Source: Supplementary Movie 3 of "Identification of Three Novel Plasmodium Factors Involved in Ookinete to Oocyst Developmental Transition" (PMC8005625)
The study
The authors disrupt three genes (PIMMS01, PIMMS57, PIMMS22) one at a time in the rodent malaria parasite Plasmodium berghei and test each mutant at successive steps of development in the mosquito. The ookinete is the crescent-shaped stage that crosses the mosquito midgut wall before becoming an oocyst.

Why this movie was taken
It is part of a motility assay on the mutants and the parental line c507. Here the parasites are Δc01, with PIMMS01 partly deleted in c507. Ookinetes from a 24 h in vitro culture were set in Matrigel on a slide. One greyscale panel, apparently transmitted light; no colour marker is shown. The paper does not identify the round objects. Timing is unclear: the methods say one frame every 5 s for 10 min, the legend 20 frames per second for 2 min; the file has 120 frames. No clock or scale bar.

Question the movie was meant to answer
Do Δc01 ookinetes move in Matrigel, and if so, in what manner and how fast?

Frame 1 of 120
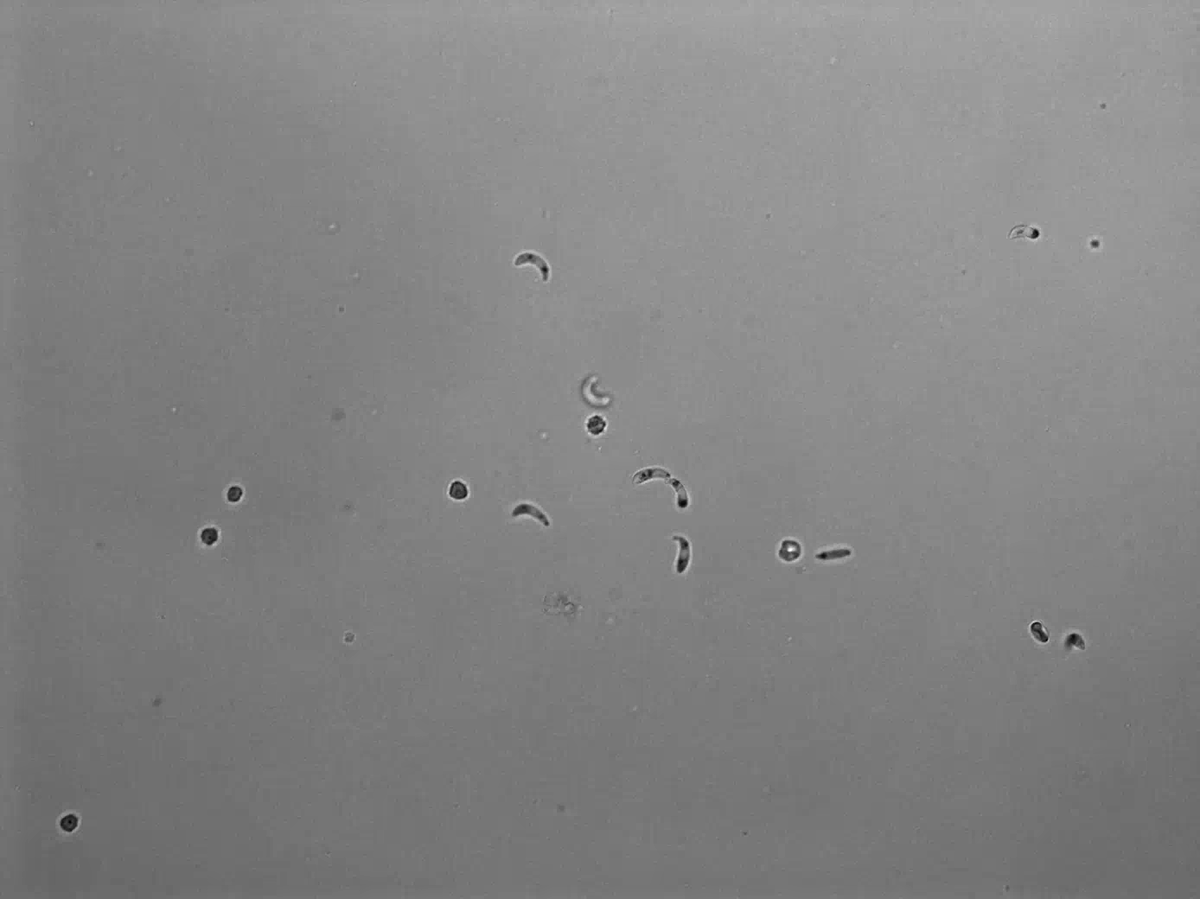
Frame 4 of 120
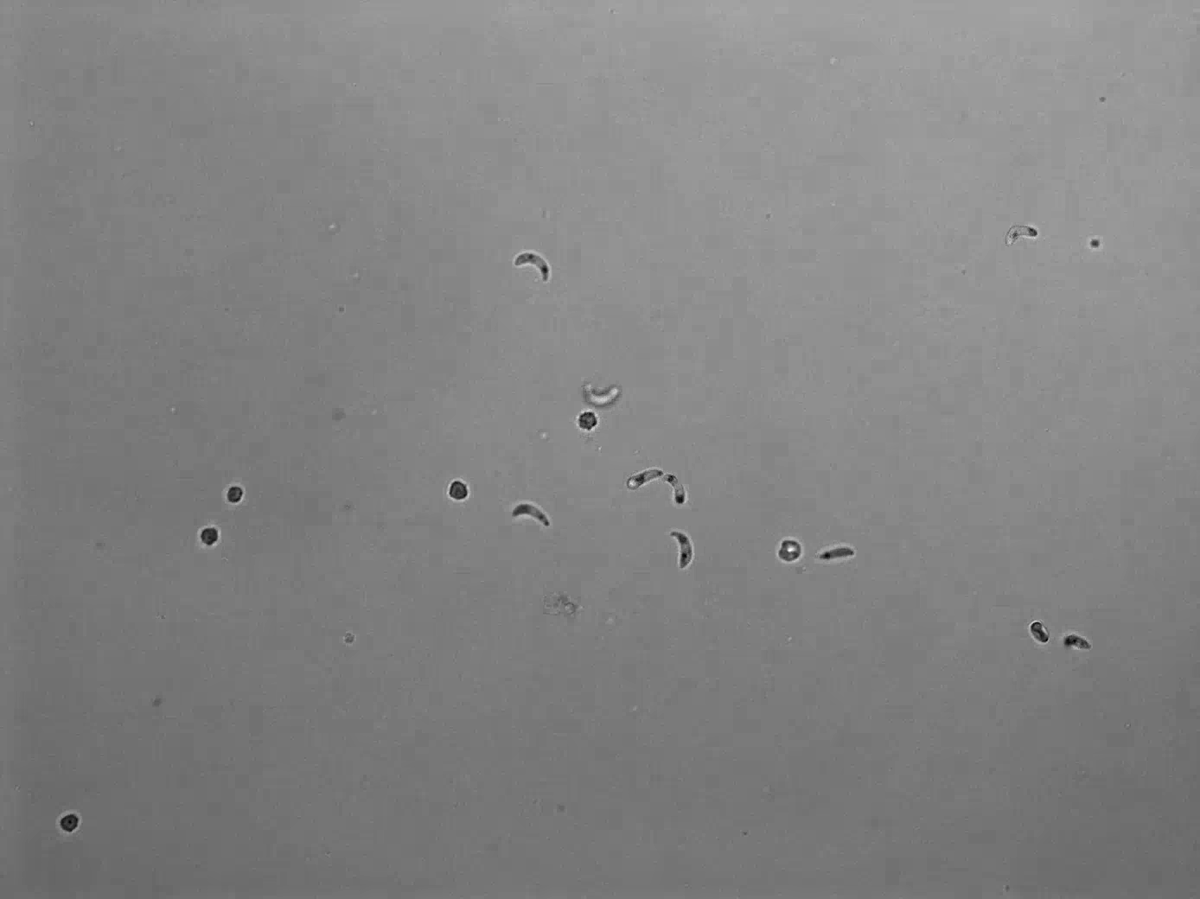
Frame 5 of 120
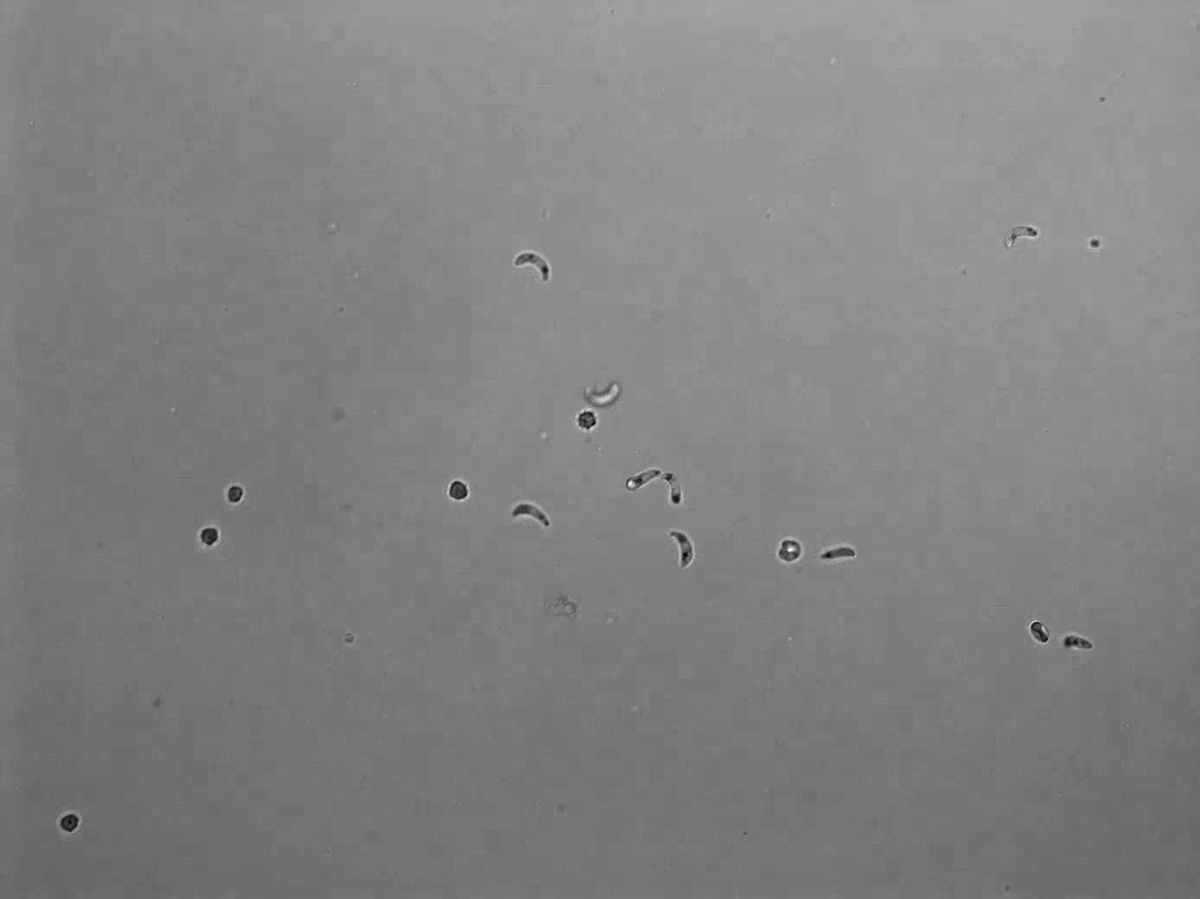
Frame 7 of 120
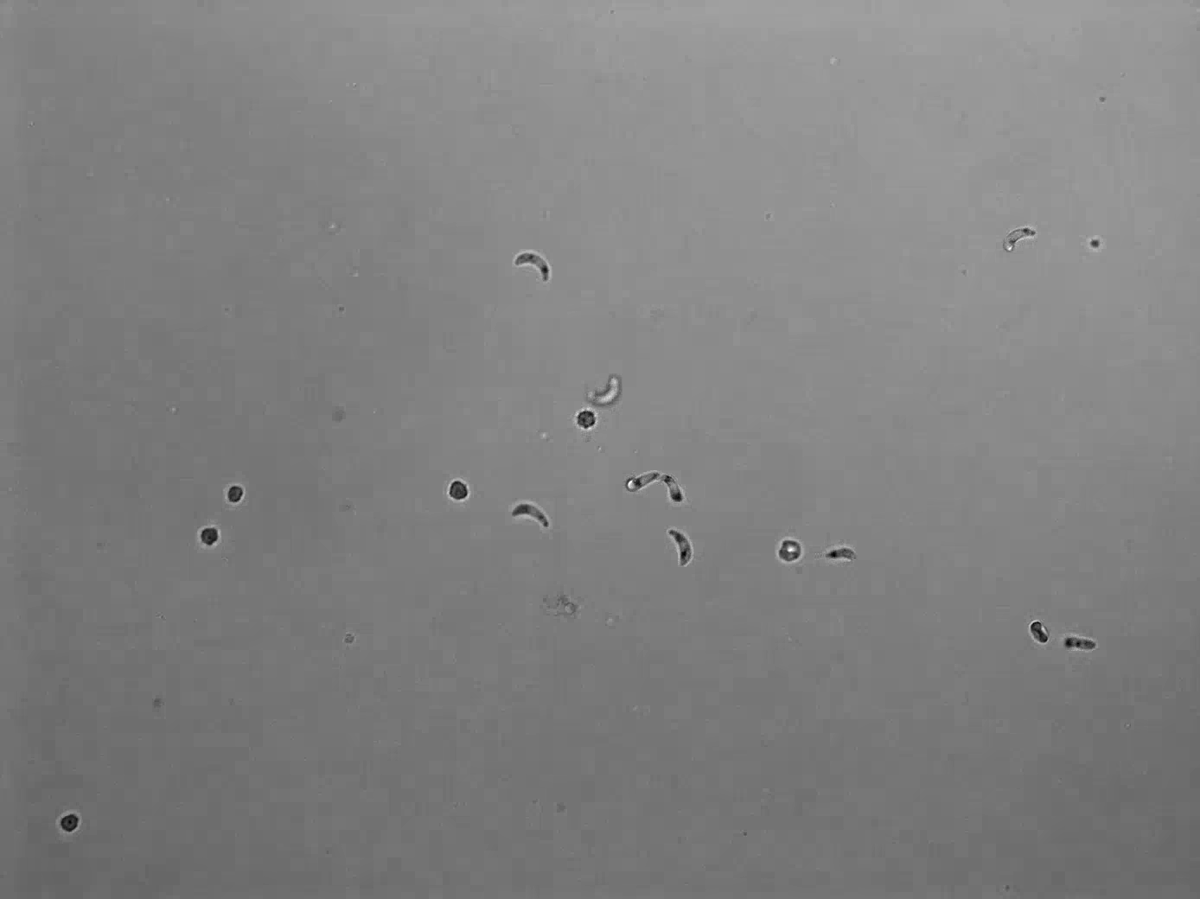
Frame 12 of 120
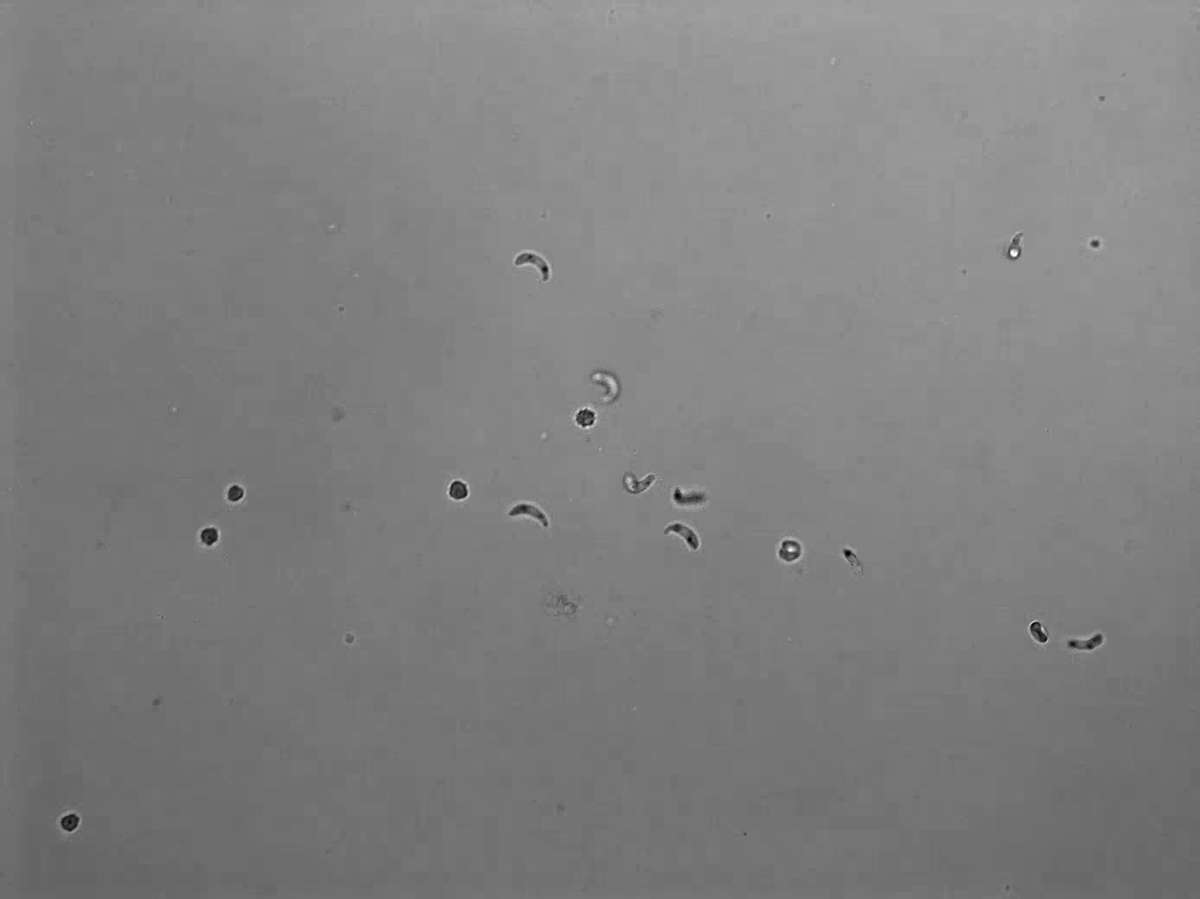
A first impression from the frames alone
Near-clockwork circling: about 27 frames per orbit, almost three orbits. Seen: the cell repeats its postures at almost equal intervals. It opens up-right at frames 1, 28 and 55, opens up at 4, 31 and 58, and opens right at about 25, 52 and 79. This sharpens the notes' 'about once in 30 frames'. Its body lies on the side of a nearly fixed centre opposite its opening, as expected if it follows its own arc and does not spin about its middle. Inference: the orbit is nearly planar, so path length is less hidden by depth than in the corkscrewing cells. If the body covers roughly half the circle, is 10 µm along its arc, and frames are 5 s apart, path speed is roughly 9 µm/min. That is well above the 3.5 µm/min net figure and near the cited wild-type path speed. The low net speeds may therefore reflect geometry and not a weak mutant motor.

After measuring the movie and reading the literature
One ookinete circles in place for two laps
One mutant malaria ookinete, of about ten in the film, glides round an almost fixed circle for two full laps of roughly 27 to 29 frames, then slows and breaks off a third lap beside a crenated cell, so its small net progress comes from its circular path and not from an unusually slow glide.

What cannot be tested comes first: there is no depth series, so a flat circle cannot be told from a tilted one or a very shallow helix; the parental movie offers no matching circler; and this is one cell of about ten. Nothing here bears on PIMMS01.

What is seen is clear. Several ookinetes in this film corkscrew across the gel, but one crescent beside a crenated cell goes round and round. Its body stays on a circle of about 14 px radius, its centroid rides a ring of about 10 px, and the circle's median position agrees within about 1 px from lap to lap. Comparing whole images, without outlining the cell, shows each posture returning after 26-30 frames for two laps. Neighbouring static bodies hardly move, so this is not drift.

The first reader's wording is too tidy. The angular step is 12.9 +/- 6.8 degrees per frame, later laps are slower, and the fitted centre wobbles by about 3 px within a lap. The third lap is not completed: after about frame 75 turning falls from about 15 to about 1 degree per frame, with the leading end at the crenated cell, and the parasite straightens and then bends round it. Whether that body causes the slowing is untested.

Speed needs a scale and a frame interval. Fig 5E's parental panel matches Movie 1, giving 0.365 um per pixel, and its '2 min' trace spans the whole movie, which would need over 19 um/min, beyond any c507 value in Fig 5F; so 5 s per frame is favoured. The circler's centroid then covers 9-10 um/min, or about 8 if the two films differ in magnification; along the body it is 12-14. Wild-type ookinetes in 3D make 10.5 +/- 2.3 um/min, and their helix has a curvature radius of about 4 um by my calculation, against 3.1-3.6 um here. Against a perfect match, this lap lasts 2.3 min and theirs 1.6 +/- 0.4.

The simplest reading is a normal glider whose helix has little pitch. For this cell, net displacement does understate speed. But the paper already plots delta-c01 speeds averaging about 7 um/min, not different from the parent, and separating path speed from displacement, and rotation in place, are in the literature.

None of five other movies has a second multi-lap circler. The scan's strongest hit elsewhere rolls about its long axis, and one delta-c57 cell makes about half a circle. Tracking in 3D would show whether pitch varies while speed holds.

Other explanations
1. Tilted circle or low-pitch helix seen nearly end-on, rising slowly: about 40%; a variant of the best explanation, not exclusive of it. For: axis ratio 0.89, recurring fading, uneven phase. Against: high image match after 27 frames (up to 0.97), so little climb per lap. The deciding test, a z-series, does not exist.
2. Held by or bound to the crenated body: about 10% for laps 1-2. The body shifts about 13 px in frames 1-5, then about 5 px over the rest of the film, so an early interaction is possible. For frames 80-120 an interaction is likely from apparent contact, but contact in depth is not shown.
3. Spin about the cell's middle: under 5%; the centroid orbits. The Movie 4 roller shows what turning in place looks like.
4. Drift or flow: under 2%.
5. Effect of PIMMS01 loss: untestable with one cell; about 3%.

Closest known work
Nearest: PMC4286792 (passages opened). 3D tracks of wild-type P. berghei ookinetes in Matrigel: left-handed helix, period 1.6 min, radius 2.2 um, pitch 12.6 um, speed 10.5 um/min; separates path speed from net displacement; cites Vlachou 2004 (not opened) for stationary rotation, directional spiralling and straight segments. Same: periodic curved gliding at similar speed. What is left as new: one measured example with almost no apparent pitch, a longer lap and a circle held for two laps.
PMC3402405 (passages opened): wild-type ookinetes 6.8 um/min, 84% helical; sporozoites circle; IMC1h-knockout ookinetes glide straight. No circling ookinete in the passages read.
PMC11631758 (opening seen in search only): circular, helical and rolling gliding modes in Toxoplasma and related parasites.
PMC8296654, PMC6760768 (search only).

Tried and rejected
First static-body tracking used wrong coordinates; redone. Segmentation in frames 100-120 fails where the cell overlaps the crenated body, so no speed is quoted there; in frames 80-98 the centroid moves 0.47 px per frame but the cell is partly masked. End-tip angles from the ring profile were noisy. Automatic segmentation of the crenated body at frame 60 merged it with the ookinete and was not used. The Movie 4 recurrence hit was rejected as rolling. A digital match of Fig 5E was impossible, so it was matched by eye and by object spacing. Searches gave no direct report of circling ookinetes, in titles and abstracts only.

